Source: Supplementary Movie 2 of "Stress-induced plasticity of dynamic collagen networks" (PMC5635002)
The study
The authors embed human breast cancer cells (MDA-MB-231) in reconstituted 3D type-I collagen gels and ask how forces from cells, and stretching or shearing applied from outside, affect the fibre network, and whether any deformation is reversible. They combine imaging, mechanical measurements and a computer model.

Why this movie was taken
It is part of the basic description of a cell pair after seeding in the gel. It is a single-panel confocal reflection movie, shown in green. Reflected light shows the collagen fibres without a fluorescent label; the cells can also be visible in this channel. No drug treatment is stated for this movie. Gels in the study are 1.5 mg/ml collagen, set at 37 °C. The printed clock (h:min:s) runs from 00:00:00 to 02:55:00; with about 351 distinct frames this is roughly 30 s per frame (inferred, not stated). Many frames in the file are duplicates. Scale bar 75 µm.

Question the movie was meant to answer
Does the collagen network around a pair of cells change over the hours after seeding, and if so where, when and how?

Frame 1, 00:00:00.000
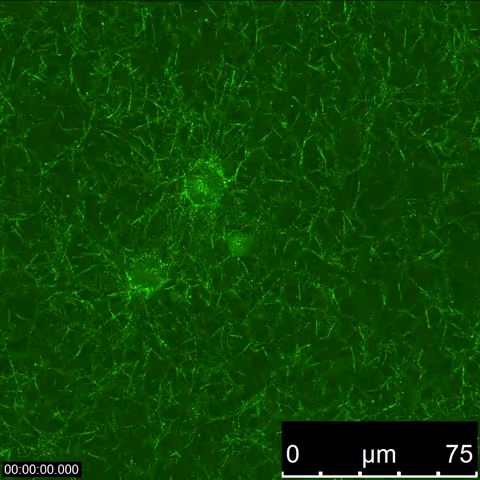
Two breast cancer cells sit in a mesh of type-I collagen fibrils that carries load but has little resistance to bending. MDA-MB-231 cells typically grip collagen through integrins and pull with actomyosin; pulled fibrils reorient along the tension and stiffen, while those under compression buckle, so force can travel several cell diameters. Between two contracting cells the pulls add up, which in other collagen gels gathers fibres into an aligned band. If crosslinks hold, the mesh should spring back when force stops; if bonds slip and re-form, or new ones form, the change could persist. This movie can show whether and where remodelling occurs, but without a release step it cannot by itself test reversibility.

At the start both cells are rounded, roughly 15 µm across and about 40 µm apart, with no long protrusions; in the study's bright-field movie of the same pair, the upper cell carries only a low ragged cap on its outer side. Far from them the fibrils are short, thin and run in many directions, as expected of a nearly unloaded gel. Close to the cells, collagen is already somewhat denser, and some fibrils point toward the upper cell, so early pulling has probably begun, although trapping during gelation could contribute. Between them there is only diffuse, speckled signal, no denser than distant gel. The smaller bright spot beside the gap is probably an optical reflection and not a third cell, since bright field shows nothing there.

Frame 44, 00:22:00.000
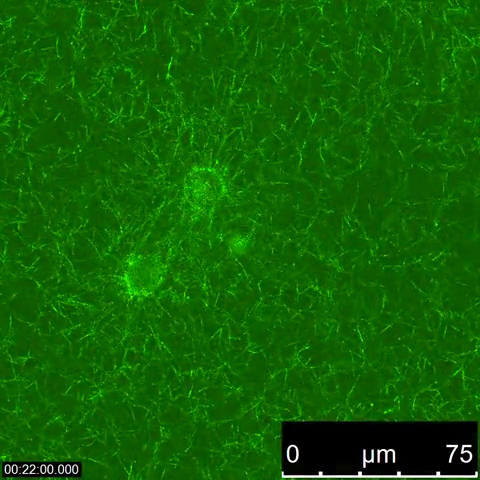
The two cells are pulling the surrounding collagen inward, and the first aligned strands appear between them. Tracked fibrils 25–50 µm from the middle of the pair move toward it by about 0.4 µm in the first five minutes and 0.9 µm by 16 minutes, while gel away from the pair shows no such convergence. Actomyosin traction through integrin grips is the probable cause; rounded MDA-MB-231 cells elsewhere also displace collagen mainly along the direction normal to their surface (PMC4909212).

Between about 12 and 18 minutes both cells put out short protrusions. In reflection the upper cell tapers into the gap and the lower cell points a corner back at it; bright field of the same pair shows ragged, bleb-like bulges at both margins. By 20–22 minutes the upper cell is smooth and round again, and the collagen has recoiled outward by about 0.15 µm. That suggests part of the strain is elastic, while most of the displacement is held under whatever pull remains.

Faint, roughly parallel fibrils along the axis joining the cells become recognisable at about 14 minutes and are still there at 22, but they are sparse: fibre signal in the gap barely exceeds that of distant gel. Spacing dips to about 38 µm during the protrusive burst, partly because protrusions shift the outlines, and is 40 µm again at 22. Overall brightness fluctuates, so brightness alone cannot show denser collagen.

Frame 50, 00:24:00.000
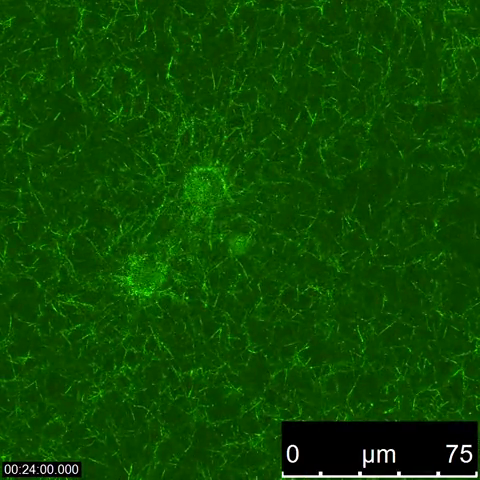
The cell pair and its collagen do not visibly change over these two minutes. Both cells stay rounded and about 40 µm apart, and the loose strands along the axis joining them persist without clearly thickening or merging into a bundle. The lower cell's edge looks more speckled than before, with short fibrils around it. That could be small movements of its surface or of attached collagen, but it is no larger than the variation between neighbouring frames.

Far from the pair, individual fibrils can be recognised in the same places and orientations, so over this interval the distant network is neither flowing nor being measurably dragged, and focus is fairly stable. The overall dimming affects the whole gel, so it does not indicate collagen loss. The strands' persistence fits steady tension from both cells, with remodelling probably too slow to see in two minutes, but it cannot separate elastic alignment held by continuing pull from fibrils already locked in place by new bonds.

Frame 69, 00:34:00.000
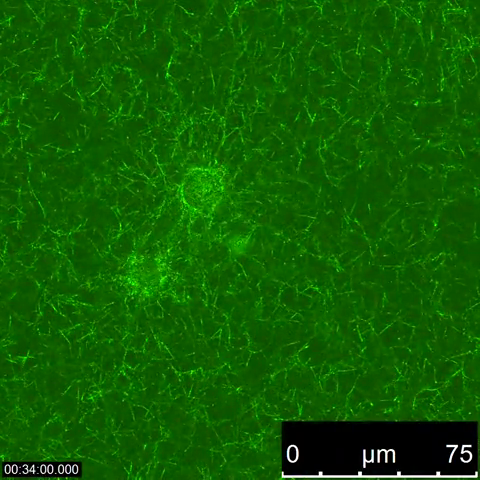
The pair is gathering fibrils along its axis while the upper cell sends a cluster of short protrusions around its margin. Fibre signal in the gap, near the distant-gel level at 24 minutes, approaches twice that level by 34, although the strands are still loose and separate. Continued traction on both ends, turning and recruiting fibrils, is the probable cause.

In bright field of the same pair, small blebs or ruffles leave the upper cell's outer flank at about 26 minutes, reach its gap-facing side at 28 to 31, and then move along the rim to the far flank. In reflection this shows as a speckled, tapered lower edge at 30 minutes that gives way to a crisp rim on the side nearer the neighbour. The surface change is therefore real cortical activity and not only a shift of the optical section. The lower cell stays ragged, with bright speckles around a dimmer centre.

Centre spacing is about 38 to 39 µm. Collagen farther out holds its place: fibrils keep their positions and orientations, with no further net inward movement in these ten minutes. So remodelling at this stage is concentrated between the cells.

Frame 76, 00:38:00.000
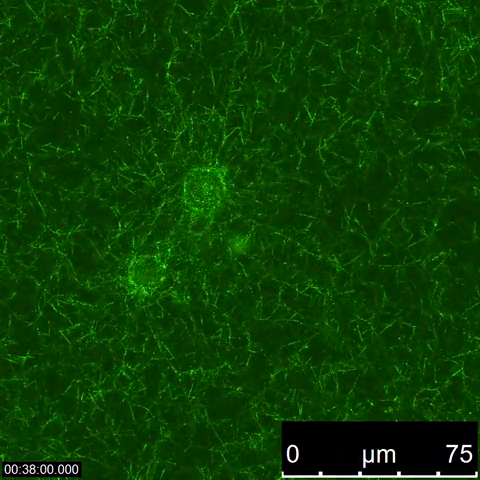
The upper cell's protrusions are moving round its margin back toward the gap, while its body stays rounded. Its lower rim becomes speckled, clearly by 37 minutes, and its outline more angular. In bright field of the same pair a row of small blebs or ruffles sits on the outer flank at 34 to 36 minutes and edges toward the gap-facing side by 37 to 38. Local pressure or actin pushing on the membrane would produce this; with no sign that the whole body elongates, it is not evidence of spreading. A small ring of collagen just below the cell adds to the ragged look of that edge.

The lower cell's ragged speckle resolves into a clearer rim around a dim centre, so that speckling was less persistent than it looked at 34 minutes. The cell may have shifted slightly through the optical section.

The cells are about 39 µm apart. The strands between them remain loose, with fibre signal in the gap about twice that of distant gel. Distant fibrils keep their positions as the whole image dims, so the dimming is not collagen loss and no new long-range pulling is evident.

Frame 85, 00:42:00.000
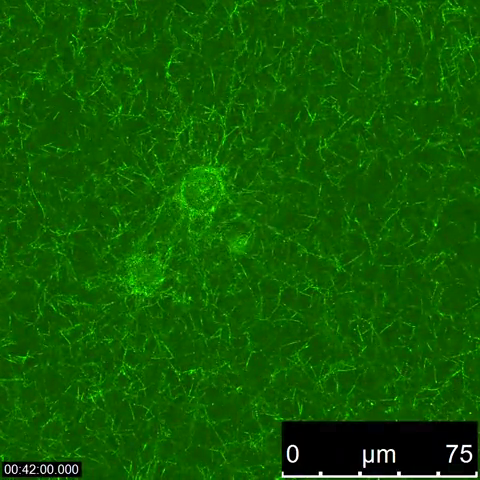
The upper cell's protrusive zone passes across its gap-facing side and moves on, so the outgrowth was brief and not sustained spreading. In bright field of the same pair a low cap bulges into the gap at 39 to 40 minutes; by 41 to 42 the bulge has moved along the rim to the flank facing the lower cell's outer side. In reflection the edge still tapers at 40, and a circular rim is back by 41 to 42. Blebs are normally pulled back as a contractile cortex re-forms beneath the membrane; a site of weakened cortex that travels along the rim would explain why the bulge moves instead of recurring in one place. Below the re-formed rim, the small ring of collagen and short strands remain where they were.

The lower cell again looks speckled throughout, more like its earlier flicker than a lasting change.

The strands joining the cells persist without bundling, and spacing is about 38 to 39 µm. Distant fibrils hold their places while background rises across the whole gel, so the brightening does not indicate new collagen.

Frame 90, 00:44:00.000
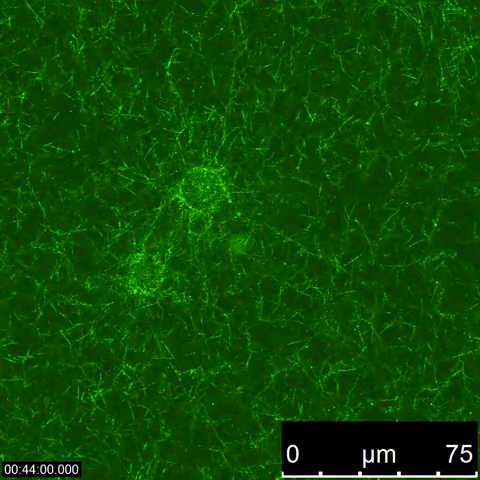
The upper cell's protrusive zone continues along its margin, with no net spreading or movement of the cell. Its smooth rim becomes granular by 44 minutes, with small bright points on the flanks either side of the gap-facing edge. In bright field of the same pair, short spiky protrusions stand at the flank the bulge had reached at 42 minutes, so the clearest of these points is real surface activity. The protrusions may grip nearby fibrils, but adhesion is not visible here.

The cell therefore alternates between smooth and ragged edges because protrusions move round it, rather than because the whole cell rounds up and relaxes.

The lower cell stays speckled and ragged. The joining strands persist without bundling, and the cells are about 39 µm apart. Distant fibrils hold their positions as the whole gel dims, so these surface fluctuations produce no visible long-range displacement.

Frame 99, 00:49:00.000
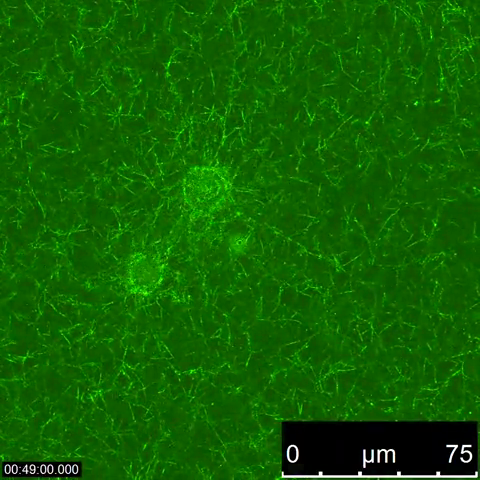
The upper cell's protrusive zone has swung round to the flank away from its neighbour, so it is not probing the gap at this moment. In bright field of the same pair, blebs and spikes crowd the outer flank from about 46 to 49 minutes while the gap-facing rim is smooth. Since it faced the gap at about 29 to 31 and again at 40 to 42 minutes, the zone appears to circle the cell at roughly 30° a minute, one lap in about 12 minutes, like the circus movements described in other blebbing cells. In reflection the outline turns angular at 48 to 49 minutes. The tapering speckle on the gap side is probably the fixed ring of collagen just below the cell and not a new outgrowth.

The lower cell regains a rim around a dim centre, another turn of its earlier flicker.

The pair is 39 to 40 µm apart, and the strands between them persist without condensing; fibre signal in the gap has stayed near twice that of distant gel since about 36 minutes. Distant fibrils keep their positions while background dips and then rises across the whole gel, so there is still no visible long-range dragging or collagen gain.

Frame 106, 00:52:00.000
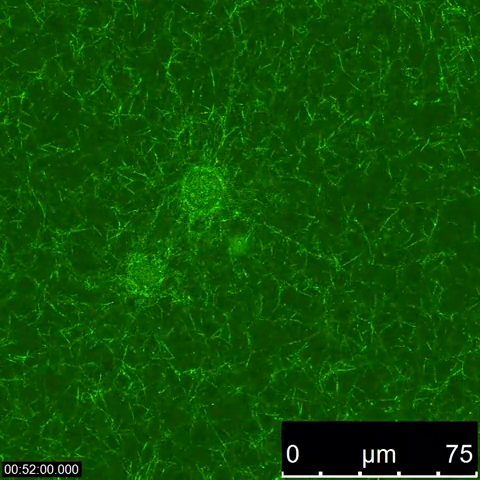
The upper cell's protrusive zone keeps circling and comes round toward the gap again. In bright field of the same pair, small bulges move from the outer flank at 50 minutes to the edge bordering the gap at 51 to 52, about 12 minutes after the previous pass. In reflection the outline softens into a granular disc with loose speckle on its gap-facing side, where the small ring of collagen stays in place. The cell is thus neither spreading nor simply withdrawing; a local zone of protrusion and retraction is travelling along its cortex, while the cell body stays put.

The lower cell loses its rim and becomes speckled throughout, which could be its own surface activity or a slight shift through the optical section.

The loose strands joining the cells persist without bundling, and fibre signal in the gap is unchanged. Spacing is about 39 µm. Distant fibrils keep their positions as the whole gel dims, so the mesh is neither visibly dragged nor losing collagen. Any tension the pair exerts is probably holding the existing alignment rather than advancing it.

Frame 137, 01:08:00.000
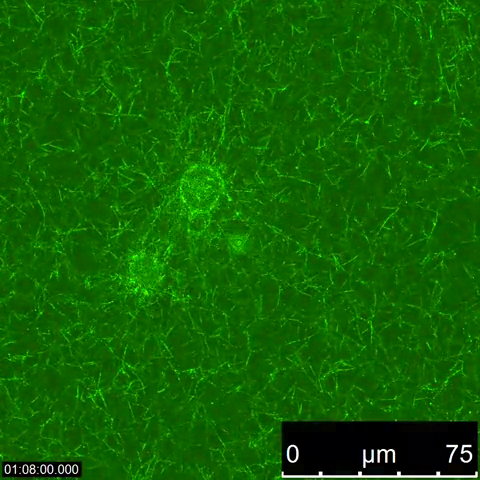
The pair holds its collagen link without measurably strengthening it. Strands still run from the upper cell's gap-side flank to the near side of the lower cell along a path that stays fixed in the gel, with a second faint strand about 2.5 µm to one side. Fibre signal in the gap remains about twice that of distant gel throughout these 16 minutes, and the strands' alignment with the axis does not increase. Sustained actomyosin pull balanced by the strands' resistance is probable.

The upper cell's protrusive zone makes more than one further lap. In bright field of the same pair it caps the outer side at 54 to 58 minutes, borders the gap at about 62 to 65, and has moved on by 66 to 68, when reflection shows a clear rim. The small ring on the gap-facing side, outlined around 58 and 66 to 68 minutes, is present through the cycle at one place. That fits a collagen loop better than a recurring bleb.

The lower cell stays ragged, with bright speckles around its margin, perhaps gathered collagen. Spacing is about 39 µm, and distant fibrils hold their positions, so visible remodelling is confined to the pair's surroundings.

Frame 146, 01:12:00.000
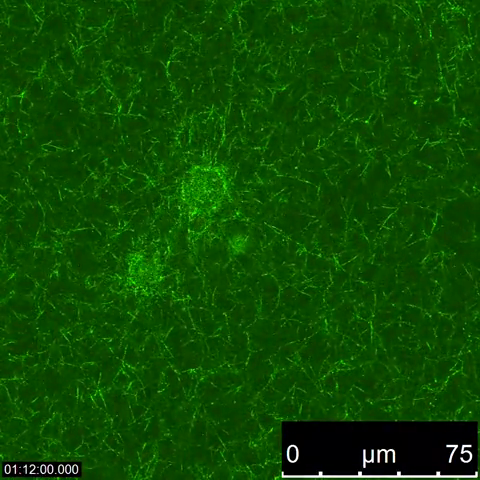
The pair's collagen link is unchanged over these four minutes, while the upper cell's protrusive zone reaches its outer flank. In bright field of the same pair, bulges crowd the flank away from the neighbour at 70 to 72 minutes. That matches the granular, more angular outline with a flattened outer edge in reflection, so the change is local cortical activity on a cell whose body stays rounded. The rim's bright outline breaks up on the gap side too, but the small ring of collagen there remains recognisable.

The strands joining the cells look fainter at 72 minutes only because the whole gel has dimmed: relative to distant fibrils their signal is undiminished. Tension has therefore not visibly relaxed, and nothing has been added.

The lower cell stays speckled, and spacing is about 39 µm. Distant fibrils keep their places, which argues against collagen loss or visible long-range dragging.

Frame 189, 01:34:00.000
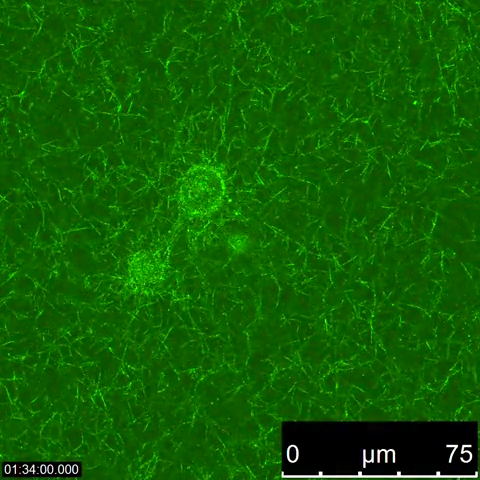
The pair keeps its collagen link and draws slightly closer, while the link strengthens only briefly. Fibre signal in the gap rises by about a third at 75 to 78 minutes, as the upper cell's protrusive zone crosses its gap-facing side, then falls back by 83 to 89. By 94 it is little above its earlier level of about twice the distant gel. Protrusions gripping and pulling fibrils could cause such a pulse, though this single coincidence proves nothing. The strands still follow the same path through the gel, and a dark gap is opening between them and the ring of collagen below the upper cell, as if fibrils there had been drawn aside.

The upper cell looks round in reflection from 76 minutes, but in bright field of the same pair protrusions still circle it about every 12 minutes, more weakly toward the end. Strong elongation is therefore not needed to hold the link; short protrusions may contribute. Short fibrils also radiate from its outer side, so it probably pulls in several directions. The lower cell stays mostly speckled and ragged.

Spacing falls from about 39 to 37.5 µm, too little to account for the alignment. Distant fibrils keep their places and orientations over 22 minutes, so visible remodelling remains local.

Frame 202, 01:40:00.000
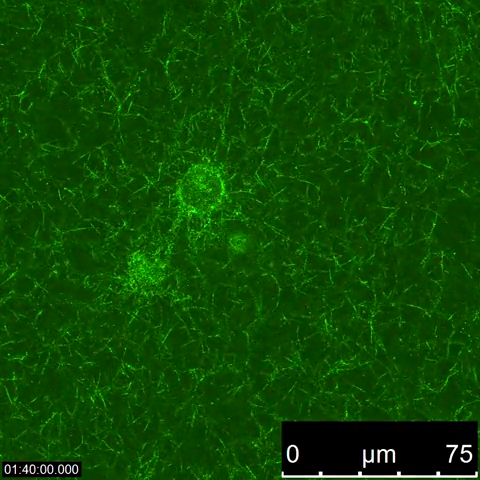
The pair abruptly strengthens its collagen link. From 97 to 99 minutes fibre signal in the gap roughly doubles, to about four times that of distant gel, and much of the gain is still there at 100. The rise comes as the upper cell's protrusive zone crosses its gap-facing side: bright field of the same pair shows it there at 96 to 98 minutes, and in reflection the rim spills toward the lower cell, feeding into the strands. Protrusions pulling fibrils into the existing path is a plausible cause; membrane or a slight shift through the optical section could add to the signal nearest the cell. The granular look at 100 minutes accompanies whole-gel dimming and does not mean the link has broken.

As the zone moves on, the upper cell's rim is grainier, with speckle on its gap-facing side and a brighter patch inside. The lower cell becomes a brighter, uniformly speckled patch.

Spacing is 37 to 38 µm, centre to centre. Distant fibrils hold their positions, so there is neither visible long-range dragging nor evidence of collagen loss.

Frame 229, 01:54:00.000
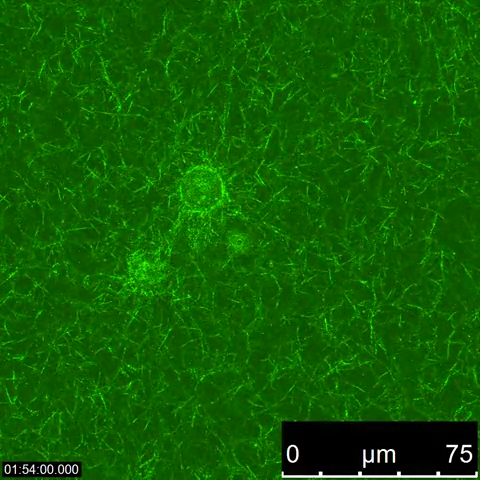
The pair retains most of its strengthened link, and the lower cell gathers a fringe of short fibrils on its far side. Fibre signal in the gap settles at about three times that of distant gel, below its peak but above its level before 97 minutes. The strands keep the same path, so the gain is probably fibrils added to an existing aligned set; elastic stretch and new bonds would look alike.

From about 100 to 110 minutes short fibrils appear below the lower cell, on the side away from its neighbour, and some point outward from it. Inward pull by that cell would produce this, though a slight shift through the optical section could reveal fibrils already there.

The upper cell regains a smooth, round rim without spreading. In bright field of the same pair its circling protrusions pass the gap side once more at 106 to 110 minutes, now weaker. A skirt of short strands fans from its gap-facing side and others radiate outward, consistent with many small grips around the cortex. Concentric rings inside it are probably reflection interference from curved surfaces.

Spacing is 37 to 38 µm. Distant fibrils keep their junctions and orientations while the whole gel dims and then brightens, so visible remodelling stays local.

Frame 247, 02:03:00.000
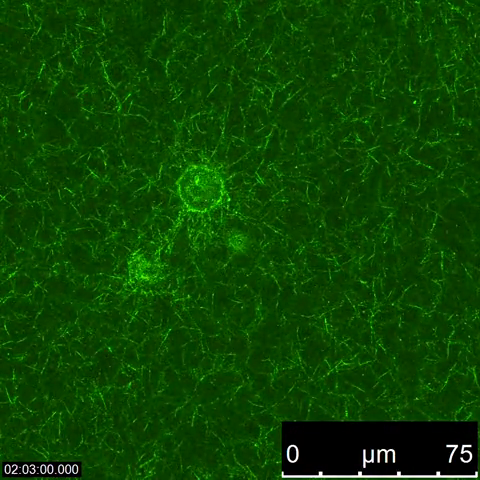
The pair strengthens its collagen link a second time. Fibre signal in the gap is steady at about three times that of distant gel until 120 minutes, then climbs from 121 to reach about five times by 123, when the narrow band stands out most clearly. Whole-gel dimming does not explain this, because the band is well above its strength in equally dim frames at 103 to 110 minutes, and distant fibrils do not gain with it. Further recruitment and straightening of fibrils under the cells' pull is probable; a small shift bringing the band into the optical section could contribute.

The upper cell's rim sharpens from about 120 minutes into a crisp, speckled circle, with a bright patch inside and short strands still fanning from its gap-facing side. In bright field of the same pair its body is round, with scattered short protrusions in place of the earlier strong circling zone. A slight shift through the optical section is therefore the likelier reason for the sharper rim.

The lower cell remains ragged, its fringe still present, and spacing stays near 37.5 µm. Distant fibrils keep their junctions and orientations, so any tension reaching them is too weak to rearrange the mesh visibly.

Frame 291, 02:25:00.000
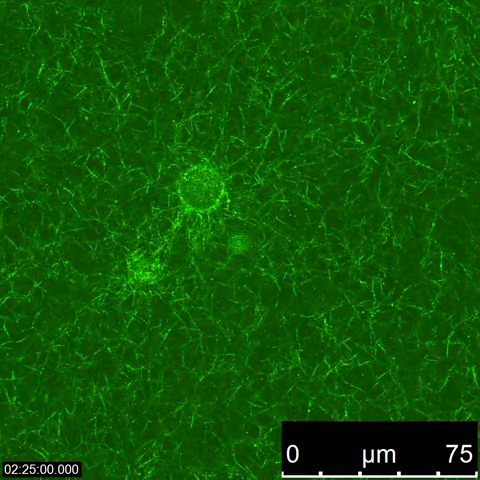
The pair carries its strengthened link at a high level. Fibre signal in the gap peaks at 125 to 133 minutes and then eases to about five times that of distant gel by 145; the band is narrow, about 1.5 to 2 µm wide, and its alignment with the axis is as good as at any time so far. Sustained pull from both cells would keep these fibrils straight. Whether bonds or continuing pull hold the band remains open.

The lower cell keeps the fringe it had by about 110 minutes. The short fibrils on its far side do not become denser, but they point outward from the cell rather more consistently by 138 to 145 minutes. That fits continued inward pull, as around the upper cell, though sectioning could affect it.

The upper cell stays round and unspread, its skirt of gap-side strands intact; in bright field of the same pair its protrusions are now scattered and short-lived.

Spacing stays near 38 µm. Distant fibrils keep the same junctions and orientations over 22 minutes, so visible remodelling is still local, and the later whole-gel brightening is not collagen gain.

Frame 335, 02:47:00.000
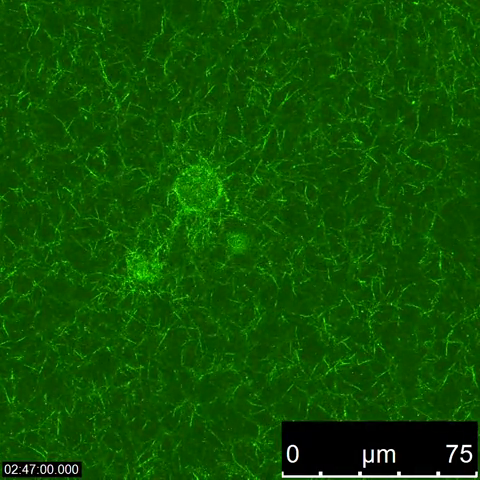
The pair maintains its collagen link without strengthening it further, so remodelling has reached a plateau. The narrow band from the upper cell's gap-facing flank to the near side of the lower cell stays traceable throughout at four to five times the distant fibre signal, as does the skirt of short strands beside it. Continued actomyosin pull is probable, perhaps balanced by the resistance of already straightened fibrils, but bonds holding them in place would look the same.

The upper cell seems to taper toward the band at about 148 minutes, but in bright field of the same pair its body is round then. The taper is more likely collagen at the band's root than a push of the cell. Its body edges about 1 µm sideways, of which roughly half is a shift of the whole gel; the rest is near the limit of detection.

The lower cell stays compact and speckled, its radial fringe persisting without growth. Spacing stays near 38 µm, and distant fibrils keep their junctions and orientations, so visible remodelling remains local.

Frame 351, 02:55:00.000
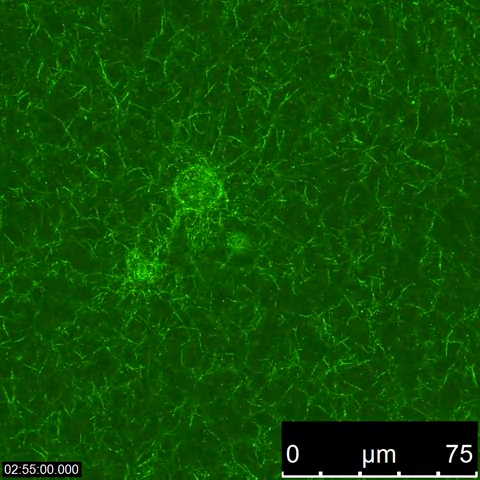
The pair ends the movie still holding its collagen link at a plateau. The narrow band from the upper cell's gap-facing flank to the near side of the lower cell stays traceable over these eight minutes without clear thickening, and the skirt of short strands beside it persists, as does the lower cell's radial fringe. The upper cell stays round, its interior slightly more granular, no more than its usual fluctuation.

Compared with the start, the cells first drew surrounding collagen inward within about 16 minutes, then built an aligned band between them in steps, at about 20 to 36, 97 and 121 minutes, without lasting spreading. Fibre signal in the gap has risen from the distant-gel level to nearly five times it, while the cells have come only 2 to 3 µm closer, from about 40 to 37.5 µm. Sustained actomyosin traction is the probable cause. After the early contraction, distant fibrils show no comparable inward movement, so the later visible remodelling stayed local. With no release of force, the movie cannot tell elastic alignment from fibrils locked by new bonds.

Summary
Two breast cancer cells pull on a collagen mesh, probably through integrin grips and actomyosin contraction, and remodel it in stages. In the first 16 minutes, fibrils 25–50 µm from the middle of the pair move inward by about 0.9 µm. They recoil slightly by 20–22 minutes and then hold. Loose aligned strands are recognisable from about 14 minutes. Fibre signal in the gap (squared local contrast relative to distant gel) then rises in steps: from the distant-gel level to about twice it between 20 and 36 minutes, unchanged to about 73, about three times after a jump at 97, and five or more times after another at 121. From 145 minutes it is on a plateau. The band keeps one path in the gel throughout; its apparent fadings at 72 and 100 minutes were whole-image dimming.

The lower cell gains a fringe of short fibrils by 100–110 minutes. Both cells stay rounded, and their spacing falls from about 40 to 37.5 µm. Bright field of the same pair shows a zone of short protrusions circling the upper cell about every 12 minutes until about 110 minutes, which explains much of its changing outline.

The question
Yes: the collagen changes, with an early, wide contraction and then slower, local bundling. The first is a fast inward displacement around both cells; the second builds a narrow band between them, with short fibrils gathered around each. This fits other work on MDA-MB-231 cells in collagen, where remodelling occurs within minutes, slows within an hour and then plateaus (PMC6472805). After about 22 minutes distant fibrils show no further comparable inward movement, though the imaged section slowly changes and one plane cannot exclude small or out-of-plane motion. Cell traction is the probable cause, since the early displacement converges on the cells and not on gel elsewhere, but there is no inhibitor or cell-free control. With no release of force, the movie does not test reversibility; the small recoil at 16–22 minutes only hints at an elastic part.

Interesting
1. The protrusive zone circles the upper cell clockwise as viewed, at about 30° a minute, lap after lap. I am confident of the motion, which repeats over several laps; its mechanism is a guess, perhaps a travelling weakness in the cortex as in circus movements of other blebbing cells. Labelled actin, myosin and membrane, with and without blebbistatin, would test it.

2. Rises of the band at about 76 and 97 minutes coincide with the zone crossing the gap-facing side. Repeated short grips could ratchet fibrils in, without elongated protrusions. Confidence is low, because other passes bring no rise and the step at 121 comes when the circling has weakened. Imaging membrane and collagen together in 3D, at a higher frame rate, would show whether single protrusions pull fibrils.

3. A small ring and later a skirt of short strands sit beside the band on the upper cell's gap-facing side. The ring stays in place while protrusions come and go, so it is more likely collagen than a bleb; I am moderately confident. Separate membrane and collagen labels would settle it.

4. The upper cell shifts about 2 µm sideways between 38 and 175 minutes, but about half of this is a shift of the whole gel. The remainder could be slow migration or unequal pull; confidence is low. Its reflected outline widens by about 1 µm, but bright field shows no spreading. Embedded beads tracked in 3D would test it.

